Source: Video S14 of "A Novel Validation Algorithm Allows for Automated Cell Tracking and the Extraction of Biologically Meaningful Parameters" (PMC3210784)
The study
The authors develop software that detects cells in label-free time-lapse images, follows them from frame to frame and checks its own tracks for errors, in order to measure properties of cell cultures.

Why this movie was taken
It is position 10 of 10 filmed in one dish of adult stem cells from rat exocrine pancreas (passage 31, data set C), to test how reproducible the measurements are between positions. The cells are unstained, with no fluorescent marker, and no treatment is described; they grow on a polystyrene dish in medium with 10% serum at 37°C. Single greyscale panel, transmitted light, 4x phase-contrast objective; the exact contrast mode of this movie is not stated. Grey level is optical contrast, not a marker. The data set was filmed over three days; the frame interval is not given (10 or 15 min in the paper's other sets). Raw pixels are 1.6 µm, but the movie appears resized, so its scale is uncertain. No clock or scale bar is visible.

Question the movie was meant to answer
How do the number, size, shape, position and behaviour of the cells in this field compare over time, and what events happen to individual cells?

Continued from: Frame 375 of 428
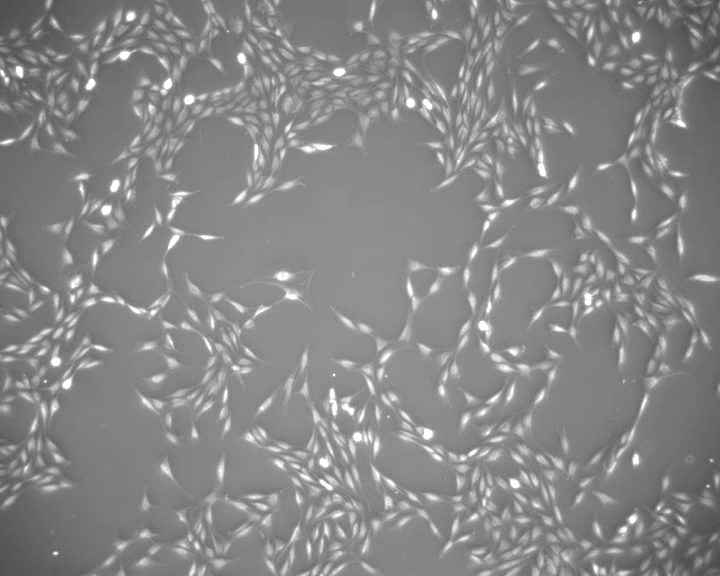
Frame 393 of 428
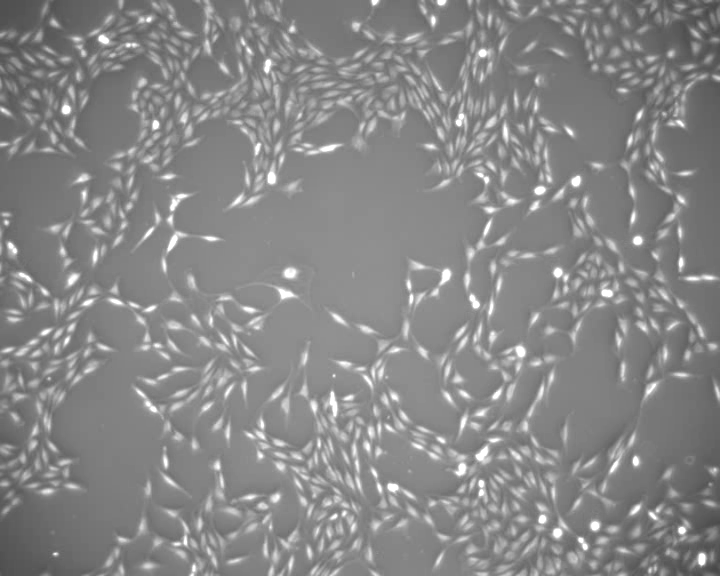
The culture keeps proliferating, probably to 920 to 1,000 cells, with mitosis now staggered throughout the network. In the upper-left corner, rounding peaks near 383, about 75 frames after its last wave, but is spread over more than 15 frames, so that group keeps a rhythm while its synchrony loosens. Left of centre, two neighbouring balls become a flat patch of cells by 381. Meanwhile the branched group just beside them holds its shape without dividing, so neither contact nor nearby mitosis is enough to set timing.

Oriented division still extends the links. Two isolated spindles at lower left divide in turn, the first by 387, and its daughters lengthen along the mother's axis toward the cluster above. At the right edge, the tip cell of a hanging line rounds at 387 and is two cells by 390, and its lower daughter all but reaches a previously isolated spindle by 393.

The upper flat cell at centre becomes rounder within its broad lamella, perhaps entering mitosis again. The long-lived body below remains one elongated, two-part body without visible lysis. The compact body by the right-hand strand is unchanged, and the clearing stays open.

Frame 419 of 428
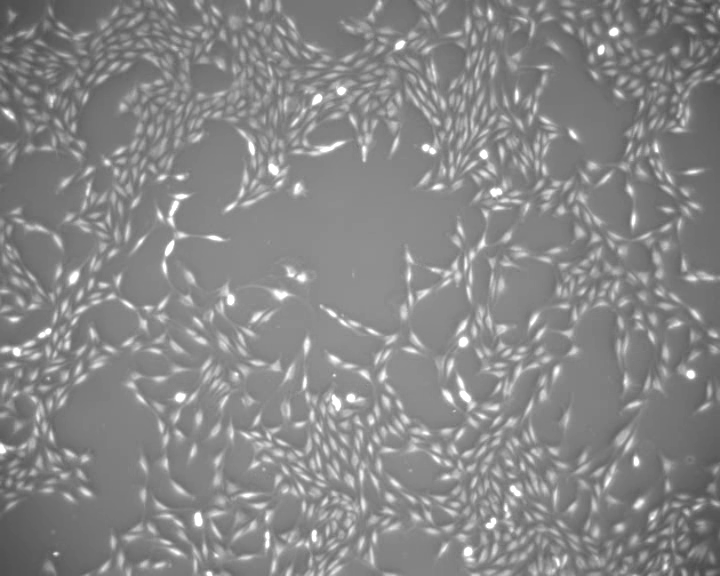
The culture keeps proliferating, probably to 1,100 to 1,200 cells, and mitosis still adds cells along existing lines. The pair reaching toward the centre from the right shows this best: both are linked spindles at 410, have contracted by 415, with the outer one a ball and the inner apparently splitting, and by 419 about four slender cells lie end to end along the old line. Their near-synchrony fits sisters or shared surroundings, and the preserved axis fits retained fibres.

The upper flat cell beside them is elongated at 406, a ball at 410 and lobed by 415, so its earlier compact body was probably not yet mitotic rounding. Two or more flattening bodies at 419 favour division, though their irregular outline leaves abnormal division or blebbing possible.

On the right, cells now bridge the foot of the hanging line to neighbouring strands, probably after its ball divided. Crowding has not visibly stopped division. The two long-lived bodies persist, fate unproven, and the clearing remains open.

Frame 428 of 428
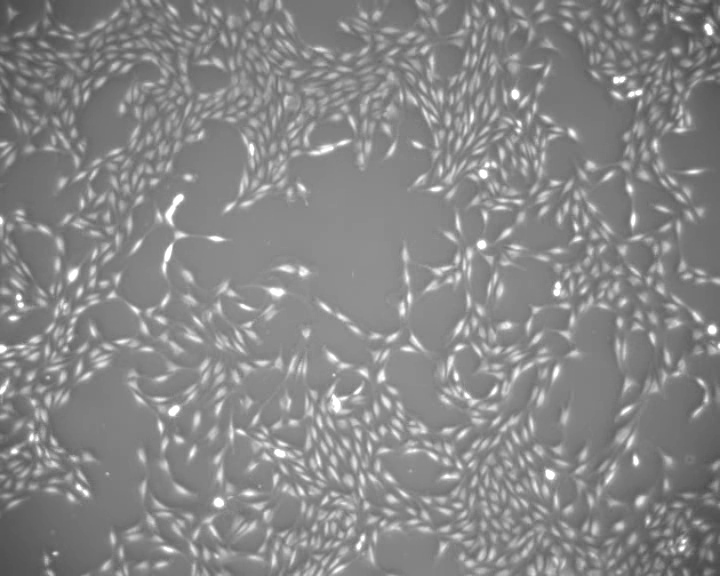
The culture ends the movie still proliferating, and local synchrony persists. In the lower-left patch, one cell rounds by 421 and is splitting by 423; several neighbours follow, including the tip cell, which rounds by 425 and is two by 428. Related cycle timing or shared surroundings could explain this. Just above, two more cells round at 423 and split by 425, and their daughters stay in line within the intact band.

Right of centre, the rounded strand cells become spindles lining a curved gap, consistent with respreading along old contacts. The upper flat central cell's products are now two spread cells, favouring ordinary division over blebbing. The branched group's upper arm contracts into compact bodies, probably entering mitosis.

At roughly 1,150 to 1,250 cells, the field has doubled about four and a half times, once per 95 frames on average (some 16 hours if three days), edge crossings aside. The clearing remains open. The compact body by the right-hand strand ends as it began, one undivided cell, and the lower-centre body seems to carry processes again, so I saw no proven death. Whether the other nine fields match cannot be judged here.

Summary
These pancreatic stem cells fill the dish by repeated division along paths that they already occupy. Attached spindles round, usually split within a few frames, and respread slowly beside kin or neighbours. The count rises from 50 to 55 cells (frame 1) to about 180 (184), 350 (256), 720 to 780 (352) and 1,150 to 1,250 (428). Doubling takes about 125 frames before 107, about 80 frames from 107 to 310, and apparently 100 to 110 afterwards; undercounting in dense bands may account for part of that last change, so a late slowdown is unproven. Mitosis breaks thin chains, and respreading daughters often repair them: the upper-left arch ruptures at 220 to 226, is rebuilt by 240, and rounds again at 295 to 302 with its line restored by 303; the corner chain above it rounds at 305 to 310 and is a thicker band by 328. Later mitoses are more scattered, and thick bands stay intact. Chains join into a network by 352, yet the large central clearing stays open. Adhesion remodelling and actomyosin contraction probably drive the rounding, and retained fibres or matrix the repair; neither cause is tested here.

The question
Partly answered. Number rises a little over twentyfold, about four and a half doublings, averaging about 95 frames each (some 16 hours if the movie spans three days), with unmeasured edge crossings included. Shape alternates between spindle or triangle and mitotic ball; in dense bands the cells form packed, aligned spindles. Absolute size and speed cannot be given without a reliable scale. Position changes from scattered cells (frame 1) to chains (184, 256) and a network (352, 428), mainly through division, with some migration. Individual events include many divisions, link rupture and repair, and prolonged rounding; no death is proven. Reproducibility across the ten positions cannot be judged from this field.

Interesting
1. Neighbours divide nearly together, and groups do so repeatedly with their own phase: rounding peaks in the upper-left arch near 223 and 298, in the corner chain above near 247, 307 and, more spread out, 383, and in the upper band near 275 and 351. These gaps of 60 to 75 frames (10 to 13 hours if three days) are close to, or slightly shorter than, the 80-frame doubling of the whole field at that stage. Inherited cycle timing is likely, as sisters and cousins share cycle lengths in other mammalian cells [PMC7018508]; shared surroundings are possible. Lineage tracking with a FUCCI reporter, comparing sisters with unrelated neighbours, would test this.

2. Daughters often keep the mother's axis and restore broken lines (173 to 184, 220 to 240, 410 to 419). I am confident of the pattern but not of its cause; in other cultured cells, daughters respread along retraction fibres into the mother's footprint [PMC7614879]. Membrane and matrix labels could reveal retained fibres or deposited tracks; laser-cutting fibres or using micropatterned matrix would test their role.

3. Three cells break the rhythm. The central spindle stays undivided until about 290 while its outline grows nearly twofold, then is two cells by 300, which suggests a long cycle (moderately sure). A small spindle at the lower right, later a compact body, never divides in 428 frames and does not clearly grow, which suggests arrest or quiescence. A cell at lower centre rounds at about 200, stays a ball for about 100 frames, then elongates from about 318 and may carry processes at the end; prolonged arrest with late respreading is likelier than death (unsure). Cycle reporters, DNA labelling and viability dyes would distinguish these.

